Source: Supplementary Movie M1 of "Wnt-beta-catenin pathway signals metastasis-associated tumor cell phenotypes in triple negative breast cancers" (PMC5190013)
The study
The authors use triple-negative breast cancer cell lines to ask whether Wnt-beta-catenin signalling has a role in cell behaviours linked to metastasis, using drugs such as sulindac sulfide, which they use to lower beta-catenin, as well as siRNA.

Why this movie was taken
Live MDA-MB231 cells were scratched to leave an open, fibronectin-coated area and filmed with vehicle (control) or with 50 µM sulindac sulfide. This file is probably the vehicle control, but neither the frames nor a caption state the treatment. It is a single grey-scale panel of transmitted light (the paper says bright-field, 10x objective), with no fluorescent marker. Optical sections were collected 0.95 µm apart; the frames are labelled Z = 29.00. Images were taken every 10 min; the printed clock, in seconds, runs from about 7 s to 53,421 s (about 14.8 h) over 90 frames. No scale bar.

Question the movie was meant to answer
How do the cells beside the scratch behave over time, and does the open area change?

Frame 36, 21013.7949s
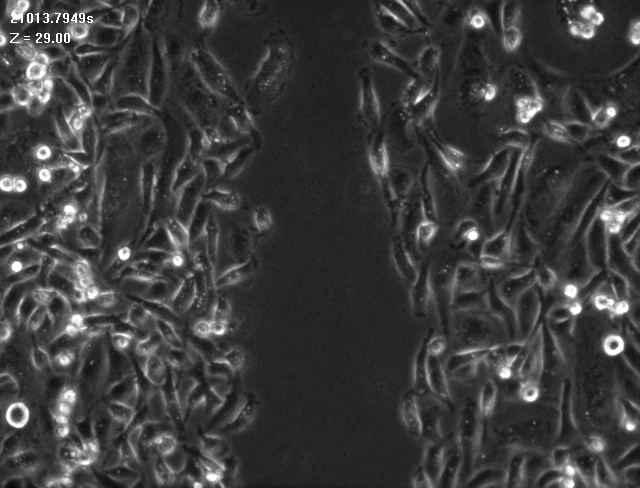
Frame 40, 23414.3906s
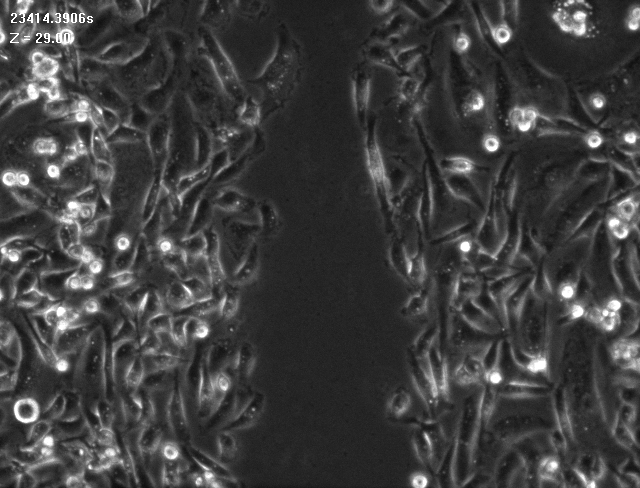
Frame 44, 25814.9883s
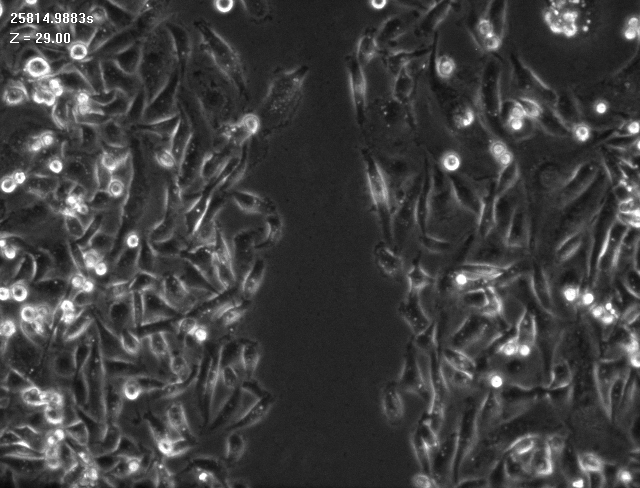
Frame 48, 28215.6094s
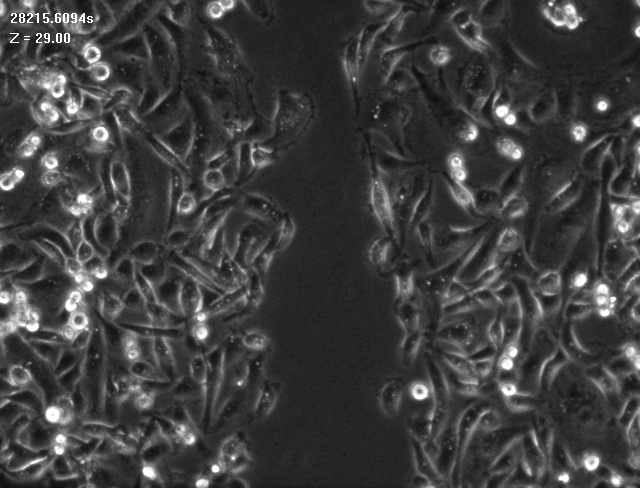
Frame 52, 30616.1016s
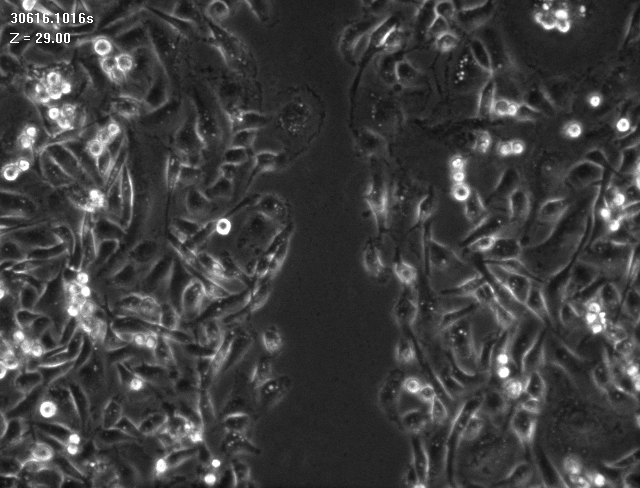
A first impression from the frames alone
The upper right margin stalls for about six hours while the left margin keeps advancing. Seen: both fronts advanced about equally until about frame 31-36. After that the upper right border, made of spindle cells lying end to end along the edge, stays at almost the same position until about frame 73, while the left margin and the lower right margin keep moving in. Late narrowing at this level therefore comes mostly from the left. The notes mention leaders turning along the margin but not a one-sided arrest that begins well before contact. Inference: edge-parallel cells under end-to-end tension may have lost outward polarity, even though this line is known to have weak junctions. Local matrix damage, a slow cell behind the edge, or unseen long processes from the left are alternatives.

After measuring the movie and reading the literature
One stretch of wound edge stalls, temporarily
While a scratch in one breast-cancer cell layer closed, a short stretch of the right edge almost stopped for a few hours while the left edge facing it mostly kept advancing; the cell layer behind the stalled stretch was unusually thin, but what caused the stall is untested.

The scratch in this control movie closes from both sides, and one stretch of the right side does fall behind, but for less time and over less length than first written. This is one stretch in one movie, and its cause is untested.

Until about frame 31 the fronts were well matched, with no band where the right moved less than half as far as the left (0 of 14). Over frames 36-55 the upper right advanced 11 px in median and the facing left 44; lower down it was 24 against 39. By band, the asymmetry is strong at y 90-120 and 150-180, moderate at y 180-210, absent at y 210-240, and absent in all 8 lower bands by the same two-fold criterion. Drift is below one pixel and the stall is visible by eye.

At y 90-180 the near-complete stop lasts about two hours, frames 41-49, after which the edge moves again slowly. The left leader closes the gap at y 110-140 by frame 56. Only y 170-200 stays nearly still for about five hours. Both fronts slow everywhere, and shorter stalls occur at other places on both margins. The stretch had run ahead of its neighbours, so part of this looks like a front straightening.

Why here? The border is a smooth chain of spindle cells with few outward lamellae. But the lower right is aligned almost as strongly and keeps moving, and alignment does not predict later speed. Replacement of the chain around frames 52-58 coincides with partial recovery at y 90-180 but not at y 160-200. Lost polarity is possible and untested.

The tissue behind is a better candidate, though not a proven one. Thin, featureless area there rose from about a tenth to a third before the stop, and inward image flow fell to zero. Yet the link between thin area and slow edge misses significance when neighbouring bands are treated as dependent (p 0.07-0.11), is absent on the left over the same period, and the edge partly recovered while the tissue stayed thin.

The paper gives mean cell velocity and distance only, with tracks on the left side; Figure 2E and Supplementary Figures S2 and S3 do not show the asymmetry. Uneven fronts, follower influence and late slowing are known, mostly in epithelia. The sulindac movie cannot serve as a repeat. I rate this as a real but single instance of ordinary front heterogeneity. Several control wounds with nuclear density, alignment and edge speed measured together would be needed.

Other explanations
1. First reader's reading, an end-to-end chain of spindle cells that lost outward polarity (about 20%). Seen: a chain with smooth outer border and few outward lamellae in frames 36-50 and again 58-71; edge-parallel index 0.34-0.68 at y 60-210 in frames 36-46, left -0.32 to 0.22. Against: the lower right has 0.24-0.55 and keeps moving; orientation does not predict the next 8 frames' speed (rho -0.06, p 0.32, 257 band-intervals; late windows -0.21 to -0.36, p 0.07-0.34); the chain is disrupted and replaced around frames 52-58. At y 90-180 the edge partly recovers at about that time, which fits this reading, but y 160-200 does not move, which does not. Tension and polarity were not measured; the paper's Supplementary Figure S3 blot shows no visible E-cadherin band for this line, which makes an epithelial-type cable less likely. 
2. General slowing with narrowing gap plus chance (about 25%). For: pooled speed v gap rho 0.64 (confounded with time); other stalls on both margins. Against: 0 of 8 lower bands show the 2-fold asymmetry, and the facing left edge had the same gap. 
3. Contact inhibition by the left leader (about 5% as sole cause). Contact at y 110-140 is at about frame 56, but the stop is at frames 41-49 with no process seen crossing. Unresolved thin processes are not excluded. 
4. Damaged matrix at a fixed place (about 5%). Nothing is visible; not tested directly. 
5. Drift, focus or tracing artefact as the main cause (under 5%): checks.

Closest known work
Nearest: PMC6110746 (opened in passages): in MDCK/HaCaT margins the followers behind the edge decide where leaders arise. Same: uneven advance tied to what lies behind. Differs: cohesive epithelia, leader emergence and not arrest, forces measured. What is left as new is only a timed example of a one-sided local slow-down in one MDA-MB231 wound. 
PMC5990758 (opened in passages): velocity rises with cell effective radius in an epithelial sheet; this speaks against thinning by itself slowing a front. 
PMC4831833 (opened in passages): MCF7 and MDCK edge speed differs by boundary position, with rise, plateau and decline; MCF7 has no border cable. Differs: imposed shape, no facing edge. 
PMC7991799 (opened in passages): 10-min scratch movies in ten lines; closure slows with time in A549, HT1080 and HaCaT. Differs: the passages read do not compare a local stretch with the facing edge. 
PMC10482382 (opened in passages): actin cables at concave MDCK edges, which pull the edge forward. 
PMC4208362 and PMC6305394 (opened in passages): front-position and single-cell scratch metrics; no local arrest in the passages read. 
PMC12527913 (abstract only): edge curvature and migration mode.

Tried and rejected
Edge orientation as predictor of later speed: no clear relation. Mean texture behind the edge: mostly none; one positive value (rho 0.58, frame 41 window). Low-texture fraction: inconsistent between windows; shift test p 0.07-0.11 on the right and no relation on the left over 36-55. First tracer jumped to a flat region at y 130-180 after frame 51; replaced by a continuity-constrained one. The new tracer is still wrong for the left at y 60 and near debris at y 310-340. Flow script failed in checks and was repaired in a check. Debris near x 230, y 330 moved about 2 px while the substrate did not. Positive check: in frames 5-31 the same tracer records advances of 72-104 px in all 14 right bands and 78-129 in 13 of 14 left bands, the failing one lying on the debris. Searches for a mesenchymal edge arrest by parallel alignment found no match; ten searches of open literature only.

